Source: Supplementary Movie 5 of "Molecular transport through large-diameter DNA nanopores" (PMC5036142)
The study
The authors build DNA origami structures designed to act as membrane channels, including the "T pore" (a flat plate with a hollow stem), and test them on artificial lipid membranes by electrical recording, electron microscopy and dye assays. No living cells are filmed.

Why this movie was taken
It tests an alternative way of attaching T pores to membranes. Instead of hydrophobic tags, the pores carry biotinylated strands with streptavidin already bound, which can bridge to biotinylated lipids (10% of the lipid). The round objects are giant unilamellar vesicles that have settled on the slide; they are made with sucrose inside, in a glucose-containing outside solution. Red is the fluorescent dye Atto 633, supplied in the outside solution only; by itself it does not cross the lipid bilayer. T pores are added at time zero. Single confocal fluorescence view, one panel. The printed clock runs from 00:00 to 05:55, most likely hours:minutes (72 frames, so about 5 min apart), but the unit is not stated. Scale bar 10 µm.

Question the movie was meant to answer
Does the dye signal inside or around the vesicles change after these pores are added, and if so when and in which vesicles?

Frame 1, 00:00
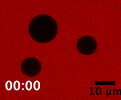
Each giant vesicle here is a single closed lipid bilayer around a sucrose solution, with no proteins or metabolism of its own. Sucrose is denser than the glucose outside, so the vesicles sink and rest on the slide. The bilayer's oily core blocks the polar, charged Atto 633, so an intact membrane should keep the dye out indefinitely. T pores are meant to breach that barrier. Streptavidin on their biotinylated strands can grip biotin-lipids, holding the plate against the membrane so that the hollow stem might be pushed through. Docking alone would not let dye in; the stem must also span the bilayer, which costs energy. Dye entry therefore reports a conducting path, although a membrane defect could give the same signal.

At time zero, all three vesicles are sealed: dye fills the surrounding solution evenly but is nearly absent from their interiors, one about 15 µm across and two about 10 µm. The two smaller lumens look marginally less empty, probably from out-of-focus light rather than leakage. Their round outlines fit intact membranes without obvious osmotic collapse. One smaller vesicle carries a dim, dye-poor body on its outer surface, probably a small vesicle or lipid lump. Neither lipid nor pores are labelled, so binding cannot be seen directly, and dye shows no enrichment at the vesicle rims.

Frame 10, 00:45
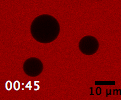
All three bilayers still hold back the dye 45 minutes after T pores were added (reading the clock as hours:minutes). Their lumens stay at a tenth to a sixth of the outside level; the two smaller ones creep up by a few percent of the bath, too little to separate from out-of-focus light. The vesicles also keep their size and round outlines, so there is no sign of bursting or large osmotic volume change. The dim body on one small vesicle is no longer clear at 00:45; it may have moved out of the optical section.

This does not mean that no pores have docked. Pores may still be diffusing to the membranes, may be held by streptavidin with the stem not inserted, or may not be bound at all, and unlabelled pores leave these indistinguishable. A lone conducting pore would also act slowly: a channel a few nanometres wide probably needs hours to fill a 10 µm vesicle, and longer for the 15 µm one. The result so far argues against many open pores or a large membrane tear, but cannot exclude a very recent or very weak leak.

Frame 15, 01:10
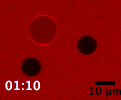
The largest vesicle has lost its barrier to Atto 633, while its two neighbours remain essentially sealed. A weak leak comes first: its lumen doubles from about a tenth to a fifth of the bath level between 00:50 and 01:05, while the neighbours rise by only a few percent of the bath. It then jumps to about three-quarters by 01:10. By the earlier estimate, one narrow pore would need hours to do this, so the jump probably needs tens of pores opening close together or a brief, larger membrane defect. The vesicle stayed round and about 15 µm across, so any tear did not destroy it.

Dye also now marks its membrane as a thin ring about a fifth brighter than the bath. No ring was detectable up to 01:05, although the outer leaflet had faced the dye for over an hour, so dye reaching the inner leaflet is the likely trigger. In other work several red dyes stick to bilayers, though Atto 633 itself was not tested [PMC3913624]. Binding to DNA or streptavidin remains possible, but a vesicle in the study's first T-pore movie also gains a ring as it suddenly fills, so the streptavidin link is probably not required. The sealed neighbours argue against the dye simply crossing intact bilayers, but do not prove that T pores caused this leak.

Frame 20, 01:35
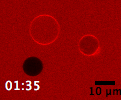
The second vesicle, one of the 10 µm pair, has now become leaky too, while the largest finishes filling and the third stays sealed. Dye in the largest lumen matched the bath by 01:15, so its leak did not close right after the 01:10 jump, which weakens the idea of a brief tear. The second lumen creeps up to about a quarter of the bath level by 01:20, then reaches half at 01:25 and nearly nine-tenths at 01:35. As in the largest vesicle, a weak leak precedes the fast one. That fits lasting openings. Despite its smaller volume, it fills more slowly than the largest did, so it probably has fewer or smaller open paths.

Its membrane gains a dye rim that strengthens as its lumen fills, while the sealed vesicle shows none, so dye coating seems tied to dye arriving inside. A bright patch outside this rim appears faintly at 01:30 and clearly at 01:35, where the dye-poor body was attached during the first 40 minutes. That body was probably lipid or a small vesicle already present, now taking up dye, rather than new DNA-streptavidin material. Staggered onsets suggest chance insertion or cooperative build-up, but without a pore-free control, T pores remain unproven as the cause.

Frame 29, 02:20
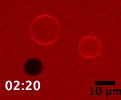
The second leaky vesicle finishes filling, reaching the bath's dye level by about 01:40, so its openings conducted for at least 20 minutes. Its lumen then overshoots to about a tenth above the bath around 02:00 and is still slightly brighter at 02:20. Passive openings cannot concentrate free dye, so the excess probably comes from dye-coated membrane above and below the section, or from dye-binding material inside. The third membrane still holds dye out, with no ring.

The second vesicle also gains membrane outline: its cross-section widens from just under 10 to about 10.5 µm after the bright patch, strongest at 01:50, largely vanishes by 01:55, while small spots come and go on or inside it. A bilayer can stretch only a few percent in area before rupturing, so this patch was probably folded or tethered lipid that merged back into the vesicle. Detachment remains possible.

The sealed vesicle narrows from about 10.4 to 9.3 µm over the same period, but the largest vesicle also narrows slightly and the bath dims by several percent, so a shared focus shift probably explains it better than osmotic water loss. The second vesicle widens against that trend, which makes its gain in membrane more believable.

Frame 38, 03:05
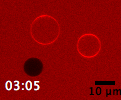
The third bilayer holds for three hours after T pores were added, while the two leaky vesicles stay near the bath's dye level. Its lumen is flat from about 02:25 to 03:00 and its membrane shows no ring, although 03:05 brings a first slight rise of a few percent of the bath. A long-lived open pore before 03:00 is unlikely, and the bilayer can clearly exclude Atto 633 for this long, although pores could be docked without spanning it.

The second vesicle's membrane gains dye steadily from about 02:30, and its rim now outshines the largest vesicle's, which does not change. Because its lumen filled long before, dye reaching the inner leaflet cannot easily explain this; dye-binding DNA, streptavidin or lipid may still be accumulating, and bright specks now drift through the bath from 02:50. An optical section nearer its equator could also sharpen the rim. Its cross-section widens from about 10.5 to 11.4 µm, but the third vesicle re-widens by a similar amount, from about 9.3 to 9.9 µm, as the bath brightens. A shared focus shift therefore probably explains most of this later widening, rather than further lipid uptake.

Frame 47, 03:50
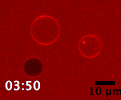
The third bilayer has begun to leak, so all three vesicles have now lost their barrier to Atto 633. Its lumen starts to rise at about 03:05, passes a third of the bath level by 03:20 and climbs steadily to just over half by 03:50, with no jump like the largest vesicle's. At this starting pace it would take about two hours to fill, which could fit one or a few narrow pores staying open, though a small persistent defect would look similar. A faint rim emerges as the lumen brightens, barely detectable at 03:10 to 03:25 and visible by 03:45. The coating therefore grows along with dye inside, as expected if dye stains the inner leaflet, and heavy coating is not required for leakage to start.

The second vesicle's rim dims abruptly between 03:15 and 03:20, as its outline narrows from about 11.4 to 10.9 µm and bright, shifting spots appear within it. Some dye-binding membrane may be clustering or budding inward. The third vesicle narrows at the same time, so a focus change probably contributes, although the largest vesicle's rim is unaffected. This reversal weakens my earlier idea of continuing accumulation.

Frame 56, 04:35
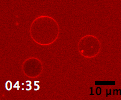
The third vesicle keeps filling through openings that have now conducted for about an hour and a half, its lumen rising from just over half to about 85% of the bath level as displayed. The rise does not slow: it gains about 0.7% of the bath level per minute, as it did before, although the gradient driving it has shrunk to about a third. A fixed set of pores should slow down, so effective permeability has probably about tripled, through more pores opening or a growing defect. Dye-coated membrane above and below the section could also add signal and make filling look faster.

Its membrane's dye ring strengthens in step with the lumen and is plain by 04:10 to 04:20. Staining of the inner leaflet as dye arrives would explain that simply, though further docking of dye-binding material is not excluded.

The largest vesicle stays equilibrated. The second lumen, slightly above the bath earlier, slips a few percent below it by 04:20 to 04:35, which steady open pores would not allow; perhaps its openings have closed and trapped dye is bleaching. Bright spots shift between its rim and interior from frame to frame, suggesting mobile clumps or small vesicles. Similar specks pass through the bath, so some may not have budded from its membrane, as I suggested earlier.

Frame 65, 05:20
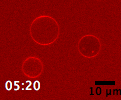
The third vesicle reaches the bath's dye level, so none of the three membranes has kept its original barrier. Its lumen rises from about 88% of the bath level at 04:40 to 94% at 04:50, matches it by 05:10 and is a few percent brighter by 05:20. It closes the last of the gap faster than a fixed permeability allows, which continues the earlier trend: more or larger openings, or signal added by its dye-coated membrane. Passing the bath level favours some added signal, since open pores can only equalize free dye.

Its dye ring also strengthens along with the lumen, and small bright specks appear inside it at 05:10 to 05:15.

The second lumen sinks further, to about 7 to 10% below the bath, while the largest lumen stays level with it. Uneven bath brightness therefore does not explain the dip. Its openings may have closed, leaving trapped dye to bleach under repeated scanning while bath dye is replenished; a vesicle in the study's first T-pore movie shows a similar slow fall after filling. A bright clump appears at different places inside and along its rim, is lost from view by 05:05, and spots are visible again by 05:20, as expected for mobile material crossing the optical section.

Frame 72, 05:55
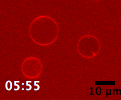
The third vesicle's lumen is now about a tenth brighter than the bath, most clearly from 05:35, so its signal no longer reports dye entry alone. Passive openings can only equalize free dye, not concentrate it. The excess probably comes from dye bound to material in the lumen, or from out-of-focus dye-coated membrane above and below the section; its rim is now the brightest of the three. Such extra signal could also explain part of the fast late filling, so my inference that its permeability kept rising is uncertain. The second vesicle overshot in the same way after it filled.

The second lumen remains about 6 to 7% below the bath and the largest lumen level with it, so only the largest shows simple, lasting equilibrium. Small spots come and go inside the third vesicle, as they do in the second, which has a clump at its rim at 05:55. These are probably mobile dye-binding aggregates or small vesicles.

All three vesicles remain round and intact, having begun to leak in turn from about 00:55, 01:20 and 03:05. Independent openings fit streptavidin-docked T pores inserting by chance, but unlabelled pores and no pore-free control shown here leave membrane defects possible.

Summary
Each giant vesicle is a lipid bilayer whose oily core excludes polar Atto 633. T pores are meant to dock when their streptavidin grips biotin-lipids; only a stem that spans the bilayer should conduct dye. Reading the clock as hours:minutes, all three vesicles stayed dark for the first 50 minutes. The largest (15 µm) leaked weakly from about 00:55, jumped to three-quarters of the bath level at 01:10 and matched it by 01:15. The second began by about 01:20 and filled by 01:40. The third excluded dye until about 03:00, then filled almost steadily and matched the bath around 05:10. Its slow filling could reflect fewer or narrower openings.

Each lumen filled to the bath level while the bilayers stayed round rather than bursting. Every leaky membrane also gained a dye rim. The second and third lumens overshot the bath by about a tenth, probably from bound or out-of-focus dye, since passive pores cannot concentrate free dye. The second later sank 6 to 10% below the bath, perhaps because its openings closed and trapped dye bleached.

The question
Yes, dye enters all three vesicles after T pores are added: from about 00:55 in the largest, 01:20 in the second and 03:05 in the third. The movie answers whether, when and where clearly. At 00:00 all lumens are dark; at 01:10 only the largest has clearly gained dye; at 03:00 two are full and one is sealed; at 04:35 the third is mostly filled; at 05:55 none is dark. Dye also appears around them, as membrane rims.

It answers the cause only partly. Late, separate onsets fit chance pore insertion, but the pores are unlabelled, no pore-free control is shown, and three vesicles are few. In the study's companion movies a bulkier dye stays outside a vesicle that Atto 633 enters, which argues against large tears there; that test is not made here, so membrane defects remain possible.

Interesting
1. Dye coats membranes only once dye is inside, and the ring grows in step with the lumen, within minutes in the largest vesicle and over about two hours in the third. Staining of the inner leaflet would explain this, although the outer leaflet faced dye for up to three hours without a ring. I am confident of the association, not the mechanism. Test: label T pores in a second colour, and try dye with lipid or streptavidin alone.

2. The largest vesicle filled within minutes of its jump, while the third took about two hours and did not slow as its gradient shrank. This could mean many pores or a large defect in one, and a few pores joined by more in the other, though bright membrane may inflate the late signal. The difference in speed is clear; its cause is uncertain. Test: fit filling curves from many vesicles across pore doses, with dyes of different sizes.

3. A dye-poor body clung to the second vesicle from the start; a bright patch appeared there as it leaked, and the vesicle widened from about 10 to 10.5 µm once the patch vanished. It may have absorbed that lipid. Later size changes are shared with the third vesicle and are probably focus. I am moderately unsure. Test: take z-stacks with labelled lipid.

